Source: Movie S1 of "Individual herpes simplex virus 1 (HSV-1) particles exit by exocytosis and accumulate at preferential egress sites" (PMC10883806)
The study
The authors built a herpes simplex virus 1 (HSV-1) strain carrying a pH-sensitive fluorescent reporter and use live-cell fluorescence microscopy to study how virus leaves infected cells, comparing cell types and related viruses.

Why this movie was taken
It is the representative time course of HSV-1 egress in Vero cells (African green monkey kidney epithelial cells). Cells were infected with HSV-1 IH02 and imaged live at 37°C, 6-7 h after infection, in TIRF mode, which favours fluorescence near the surface attached to the coverslip. Green is gM-pHluorin, a viral envelope protein fused to a GFP variant that is quenched in acidic vesicles and bright at the neutral pH outside the cell. Magenta is mRFP-VP26, a capsid tag that is not pH-sensitive. White is overlap. Both dim with photobleaching. Single merged panel, 4 min 1 s in total; about 0.5 s per distinct frame if evenly spaced. No clock. Scale bar probably 10 µm, as in the matching figure.

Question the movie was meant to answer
When, where and in what units does virus material reach the outside of the cell, and is capsid signal present with it?

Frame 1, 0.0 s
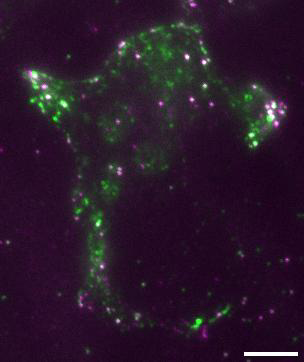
This Vero cell is a virus factory at 6-7 h of infection. From other work, HSV-1 capsids assemble in the nucleus, enter the cytoplasm and bud into membranes derived from the trans-Golgi network or endosomes. Each resulting virion sits inside a transport vesicle, which motors carry along microtubules to the plasma membrane, where fusion releases the particle. An acidic vesicle lumen quenches gM-pHluorin, while mRFP-VP26 shines throughout. Fusion should therefore make gM appear suddenly, and any VP26 in the same spot would suggest a whole virion rather than a capsid-free particle or membrane glycoprotein alone.

Egress has probably already begun, because many spots carry both markers, clustered at the tips of two broad protrusions and scattered along the cell margin and the long process. These are likely released virions still held on the surface, though a neutral internal compartment would look the same. Spots with gM but little VP26 crowd one tip and the process, fitting light particles or gM in membrane. A few VP26-dominated spots beneath the cell body could be capsids in acidic vesicles or not yet enveloped. Isolated particles on the glass beyond the cell may be shed virus or leftover inoculum. A single frame cannot date any release; that needs a spot seen switching on.

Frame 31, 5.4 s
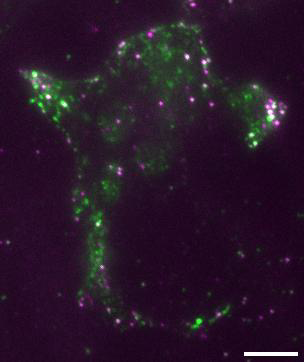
The cell is delivering capsids to its edge, but no release can be identified yet. A VP26 particle with little gM signal emerges at the top of the cell by about 2 s and runs roughly 4 µm along the upper margin, briefly reaching about 3 µm/s near 4 s, then slows and nearly stops. That fast, directed run fits a motor on a microtubule, as for the related pseudorabies virus, whose particles move at up to 2 µm/s before release [PMC4256261]. It probably carries a virion whose gM is quenched in an acidic vesicle, although an unenveloped capsid would look the same. A second VP26-rich particle separates from a two-marker spot on the cell's right flank and creeps about 2 µm along the edge.

Neither shows a sustained rise in gM, so arrival at the edge is not by itself fusion. Most two-marker spots, including the cluster at the right-hand protrusion, stay put, which supports virions held on the surface. Several VP26-rich spots beneath the cell body are equally still, so they may be docked or tethered. VP26 also fades at the extreme left tip, through movement or loss from the TIRF field.

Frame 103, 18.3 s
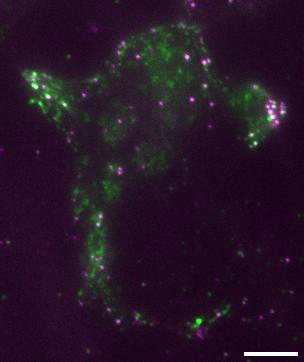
The cell yields its first, crowded candidate for release, in the left protrusion. VP26 recovers at the extreme tip, peaks at about 10-14 s and is largely gone by 18 s, so its earlier fading there was not simple bleaching. At about 13.5 s, roughly 2 µm behind the tip, gM switches on beside an older gM spot, with weaker VP26 in the same place, and stays bright to 18.3 s. This fits one of the arriving virions fusing and staying attached, although the neighbours are too close to pair the markers with confidence. The other visitors, probably capsids in acidic vesicles, seem to move away or rise out of the TIRF field.

Elsewhere the cell shows traffic without identifiable release. The VP26 particle that had slowed at the upper margin is no longer distinct and leaves no bright gM spot behind, so pausing there apparently did not end in detectable fusion. VP26 brightens at the base of the left protrusion and beside the bright gM spot on the distal process, both consistent with arrivals. At the top of the stalk of the long process, a VP26-rich spot with weaker gM appears at about 17 s, too late to judge. At the right-hand tip, VP26-rich spots shift within a cluster that stays in place, suggesting mobile particles among held ones.

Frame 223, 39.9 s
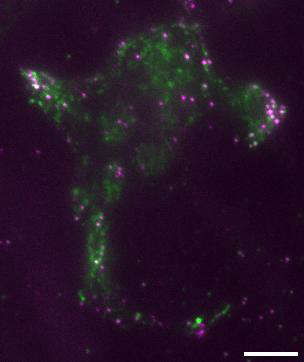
The cell has produced its first good candidate for virus release. Partway down the stalk of the long process, where only dim spots lay before, a bright spot carrying both gM and VP26 appears between 25.5 and 29.1 s and stays put to 39.9 s. Abrupt, lasting gM signal fits a vesicle fusing and its neutralised virion staying on the surface. The capsid in the same place favours a whole virion over membrane glycoprotein alone, although an already bright particle entering the TIRF field is not excluded.

Elsewhere capsids arrive without such a switch. A VP26-rich particle settles beneath the upper cell body by about 22 s and holds there with little gM, and another appears beside a still one by 39.9 s; both may be virions in acidic vesicles or unenveloped capsids. VP26 also returns to the left tip, supporting repeated visits. At the base of the stalk, a gM-rich spot brightens only at the end, so its persistence is untested.

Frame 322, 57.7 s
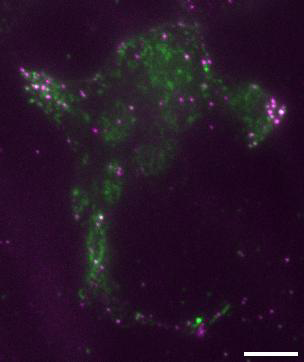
The cell adds two good candidates for whole-virion release. Beneath the cell body, a bright spot carrying gM and VP26 appears at about 41.5 s where both were only faint, and holds its place to 57.7 s. The second is at the top of the stalk, where a VP26-rich spot with weaker gM had sat for about 35 s. At about 52.5 s its gM roughly triples while VP26 about doubles, and both stay bright. The capsid was in place before the gM gain, so this fits a docked virion fusing, though movement deeper into the TIRF field probably adds to the rise in both markers.

On the right flank, a gM spot with little VP26 switches on at about 51 s just below two still VP26 spots and is still bright at 57.7 s. It is probably a light particle: in cells infected with pseudorabies virus, gM delivered only in vesicle membrane spreads away within seconds [PMC4959669].

Meanwhile, a VP26 particle appears left of the cell centre by 45.8 s and barely moves, without gaining gM, so arrival and release remain separable. The earlier stalk candidate remains, dimmer, supporting retention; the gM spot at the stalk base fades, weakening it as a retained particle.

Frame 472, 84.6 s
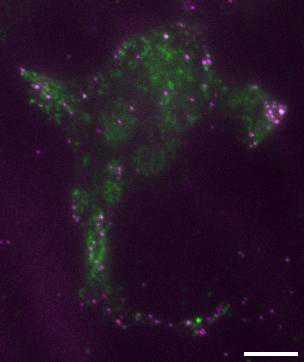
The cell now gives its clearest evidence of whole-virion release, because two capsids had long been in view before their gM switched on. At the base of the left protrusion, a VP26-rich spot had sat with little gM since about 17 s; from 65.2 s its gM rises nearly four-fold within about 1 s, and it stays nearly in place. Beneath the upper cell body, the VP26-rich spot that settled there by about 22 s triples its gM at 71.2 s, about 1.5 s before its VP26 changes. That order fits fusion neutralising an acidic vesicle, since simple entry into the TIRF field should brighten both markers together. VP26 then about doubles at both sites, perhaps as fusion brings the virion closer to the coverslip. Both capsids would have waited nearly 50 s at the membrane, longer than the roughly 9 s pause typical of pseudorabies virus [PMC4256261].

Both released candidates stay put while gM and VP26 fade together, faster than most particles on the glass. Bleaching may therefore not be the only cause; movement slightly away from the coverslip could contribute. On the right flank, the gM-rich spot has faded to near its surroundings, fitting a light particle leaving or dimming. The VP26 particle left of the cell centre dims and partly returns without gM, so it shows no release.

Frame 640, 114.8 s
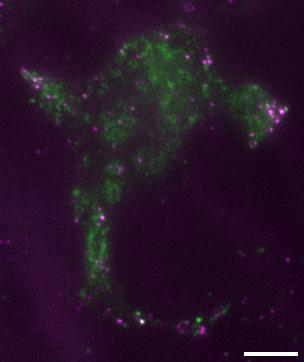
The cell now exports virus material on its distal process and at its right-hand tip. On the process, a VP26-rich particle lingers from about 100 s, and at 112.1 s a spot bright in both markers switches on within 1 µm of it as the VP26-rich spot disappears. This probably marks that virion being released, but its persistence is untested. Beside it, a dim gM spot brightens gradually over about 10 s from 94 s. That is too slow for one fusion and better fits a neutral gM structure settling closer to the glass.

At the right-hand tip, a spot already carrying VP26 gains gM about three-fold at 86.5 s and keeps its place, dimming, another good candidate for a whole virion. At the outermost edge of that tip, gM with weak VP26 switches on at about 109.5 s and persists, probably a light particle. Beneath the lower cell body, a dimmer two-marker spot holds still from 104.8 s, a weaker candidate.

VP26 again builds up at the left tip around 100-105 s and then falls, supporting transient capsid visits. The VP26 signal left of the cell centre comes and goes, briefly as two spots, without gaining gM. At the base of the left protrusion, the earlier candidate stays put with both markers, dimmer, consistent with a retained virion.

Beyond the cell, a gM-rich spot appears on the glass by 89.7 s, stays and dims, probably shed material landing there.

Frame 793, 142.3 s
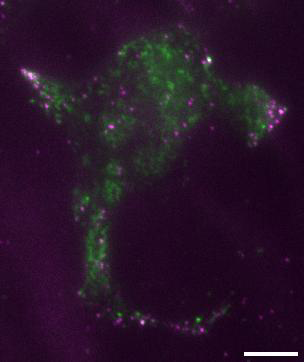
The cell now probably releases virions at two edge sites that already held capsids. On the right flank, where VP26 spots had long sat, gM begins to rise at 141.3 s, before VP26 changes much, and about a second later both markers are very bright. This fits fusion after a long wait at the membrane, though its persistence is untested.

At the left protrusion, a VP26-rich body moves about 1 µm toward the tip from 119.3 to 124.0 s and is no longer distinct by 128.7 s. Nearer the tip, both markers then brighten sharply at about 137 s and remain, more spread out, at 142.3 s. So tip visits may sometimes end in release, but several crowded particles cannot be separated here.

Other gM spots switch on with little VP26: at the right-hand tip at 126.7 s, on the long process near the stalk at about 139 s, and beside the top of the stalk at about 141 s. The first is still visible after 15 s and the second remains bright, so both are probably light particles rather than spreading membrane gM; the third is new. On the distal process, the earlier two-marker spot persists, supporting retention after release. Beneath the cell body, a newly bright VP26 particle shifts about 1 µm without gaining gM, so it shows transport only.

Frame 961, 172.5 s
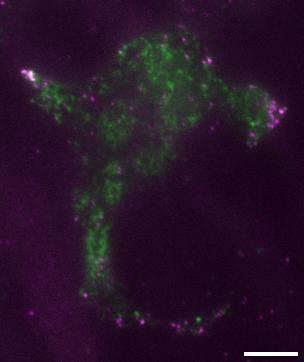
The cell keeps using its left tip as a virus outlet, although crowding hides single fusions. Both markers brighten sharply at the extreme tip at about 149 s and stay bright to 157.4 s, and the site is bright in both again at 172.5 s, so virions probably collect on the surface here, with some new release.

On the right flank, both markers stay bright at 147.4 s; over 20 s after the switch gM then halves while VP26 falls by about a quarter and holds its place, consistent with a retained virion. The gM loss is slow compared with free spreading of vesicle-membrane gM, which takes seconds in cells infected with pseudorabies virus [PMC4959669]. A change in the pH around the particle, or unequal bleaching, is a possible cause.

Beside the top of the stalk, a second gM spot switches on at about 143 s next to the one present since 141 s, while a VP26 particle is passing. The VP26 moves on along the stalk by 145 s and both gM spots, lacking capsid, fade over about 20 s, fitting light particles. Another such spot switches on in the right protrusion at about 170 s and dims.

The VP26 particle beneath the cell body is gone by 147.4 s without gM. Another appears right of the left protrusion by 157.4 s and probably shifts 1.5-2 µm, showing transport rather than release.

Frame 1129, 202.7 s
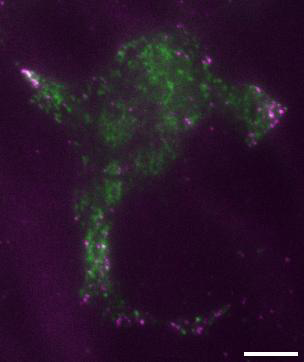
The stalk of the long process becomes the cell's most active outlet. Along its inner side, a two-marker spot at about 176-179 s moves and fades, so it is not a retained virion. About 1 µm away, a faint VP26 particle settles from about 179.5 s, and at 181.7 s gM switches on there as VP26 brightens. It then stays nearly in place to 202.7 s. Capsid first, gM second fits fusion releasing a whole virion that remains attached. Lower in the stalk, VP26 gathers from about 177.6 s, and a spot with gM appears at its edge at about 192 s and is still present at the end. This is probably another release among several capsids, but crowding prevents pairing gM with one of them.

Capsid supply seems to feed this burst. A VP26 particle is at the top of the stalk at 192.7 s and fades there, while others appear beside the first candidate by 197.7 s and on the opposite edge by 202.7 s, without clear gM gain.

At the right-hand tip, gM rises about four-fold at 188.7 s within a crowded group of VP26 spots and persists for at least 10 s, a possible further release. Beneath the right side of the cell body, a VP26 particle arrives by 202.7 s beside an older weak gM spot, so it shows arrival only. The left tip stays bright in both markers, supporting surface retention.

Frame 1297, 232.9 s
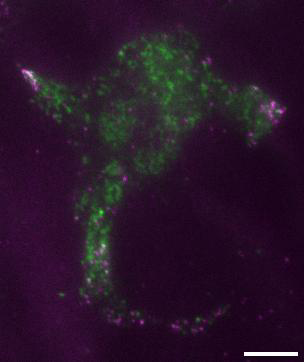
The cell continues to retain released virions while its capsids and gM reach the surface separately. The candidate on the inner side of the stalk stays bright in both markers, almost fixed, which strengthens the case for a whole virion held after fusion. The left tip also keeps both markers.

Capsid traffic does not lead to an identifiable release. A VP26 particle appears between the left protrusion and the stalk by 212.8 s, barely moves, then fades by 232.9 s without gaining gM. Another is distinct beside the top of the stalk by 227.9 s and holds there with little gM, perhaps a virion in an acidic vesicle or an unenveloped capsid. Beneath the right cell body, the newly arrived VP26 particle stays until about 214 s and then fades without gM gain. Nearby, a weak two-marker particle creeps about 1.3 µm from 218 to 225 s, perhaps in a neutral compartment or loosely held on the surface.

Lower at the stalk top, a gM spot with little VP26 switches on only at 232.9 s, fitting a light particle or membrane gM, with persistence untested. Low in the stalk, a two-marker spot appears at about 231 s, equally untested. A gM-rich spot on the glass beside the stalk base, present from about 210 s and dimming, is probably shed material landing.

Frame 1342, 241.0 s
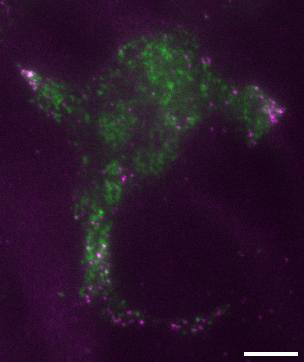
The cell ends the recording still delivering capsids to the stalk of the long process, with one possible release at the last moment. Near the retained virion candidate on the inner side, a VP26-rich spot becomes distinct by about 238 s, stays nearly still and brightens by 241.0 s, when its centre also seems to carry some gM. This could be an acidic vesicle just fusing, but the gM gain is barely more than other VP26 spots show, and the movie ends before persistence can be tested.

The gM spot with little VP26 at the stalk top lasts throughout but dims, which favours a light particle over membrane gM, since the latter spreads within seconds in cells infected with pseudorabies virus [PMC4959669]. The two-marker spot low in the stalk is lost by about 238 s, so it is not a retained virion there. Beside the stalk top, nearer the cell body, a second VP26 particle joins the still one by 234.4 s, and neither clearly gains gM. Another VP26-rich spot reaches the neck of the right protrusion by 239.7 s, so far showing only arrival.

The left tip remains bright in both markers. Overall, the movie supports intermittent, mostly single-particle release at the cell edge and processes, often with capsid and retention afterward, alongside gM appearing without detectable capsid.

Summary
HSV-1 leaves this Vero cell by vesicle transport and fusion. From other work, virions ride motor-driven vesicles to the plasma membrane; fusion neutralises the lumen and unquenches gM. At 0 s many two-marker spots already lie at the protrusion tips and along the long process, probably virions released earlier and held there. VP26 particles kept arriving, one briefly at about 3 µm/s near 4 s, and many left without gain of gM.

Candidate whole-virion releases appeared one at a time: near the left tip (about 13.5 s, crowded), in the stalk (27-28 s), beneath the cell body (41.5 s), at the stalk top (52.5 s), at the left protrusion base (65 s), beneath the upper body (71 s) and at the right-hand tip (86.5 s). Later ones came on the distal process (112 s), right flank (141-142 s) and inner stalk (182 s). The left tip accumulated both markers from about 137 s to the end, in spots too crowded to separate. Spots of gM with little VP26 also switched on abruptly, as near 51, 127, 141-143 and 233 s. Most two-marker candidates stayed in place, suggesting retention.

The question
Partly answered. Virus material reaches the outside intermittently, mostly as single spots, along cell edges, protrusions, the long process and sometimes beneath the body. VP26 accompanies many gM switch-ons, favouring whole virions; others lack detectable VP26, and those lasting many seconds fit light particles better than membrane gM, which spreads within seconds in cells infected with pseudorabies virus [PMC4959669]. The strongest evidence is 65-72 s, when two VP26 spots long in view gained gM, at one of them about 1.5 s before VP26 changed. Of the frames above, 39.9 and 114.8 s show new two-marker spots, and 172.5 and 241.0 s show the left tip holding both. VP26 often brightens too at a switch-on, so movement toward the glass contributes; this, unresolved clusters and bleaching prevent counting, and one cell gives no general rate.

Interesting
1. Capsids may wait before fusion. VP26 sat about 35 s at the stalk top and nearly 50 s at the left protrusion base and beneath the upper body before gM rose, against a typical 9 s pause for pseudorabies virus [PMC4256261]. This suggests docking or a slow priming step. Moderate confidence: each is probably one particle throughout. Faster tracking with exocyst or SNARE markers, and their depletion, would test it.

2. Retained particles lose both markers, gM somewhat faster. In 45 s most fell to about 0.3-0.4 of their gM and 0.4-0.75 of their VP26, while typical particles on the glass kept 0.65-0.85 of each. Small movements away from the coverslip, uptake into acidic compartments or unequal bleaching could each contribute. Low confidence in the cause. A brief ammonium chloride pulse would restore quenched gM, and fixed or low-dose controls would measure bleaching.

3. The left tip receives repeated VP26 visits (10-14, about 40 and 100-105 s), the first followed by a nearby gM switch-on, before both markers accumulate there. It may be a microtubule-fed outlet, or simply a trap for surface virions. Moderate confidence in the visits, low in the mechanism. Labelled microtubules, nocodazole, and washing or enzymatic release of surface virus would separate these.

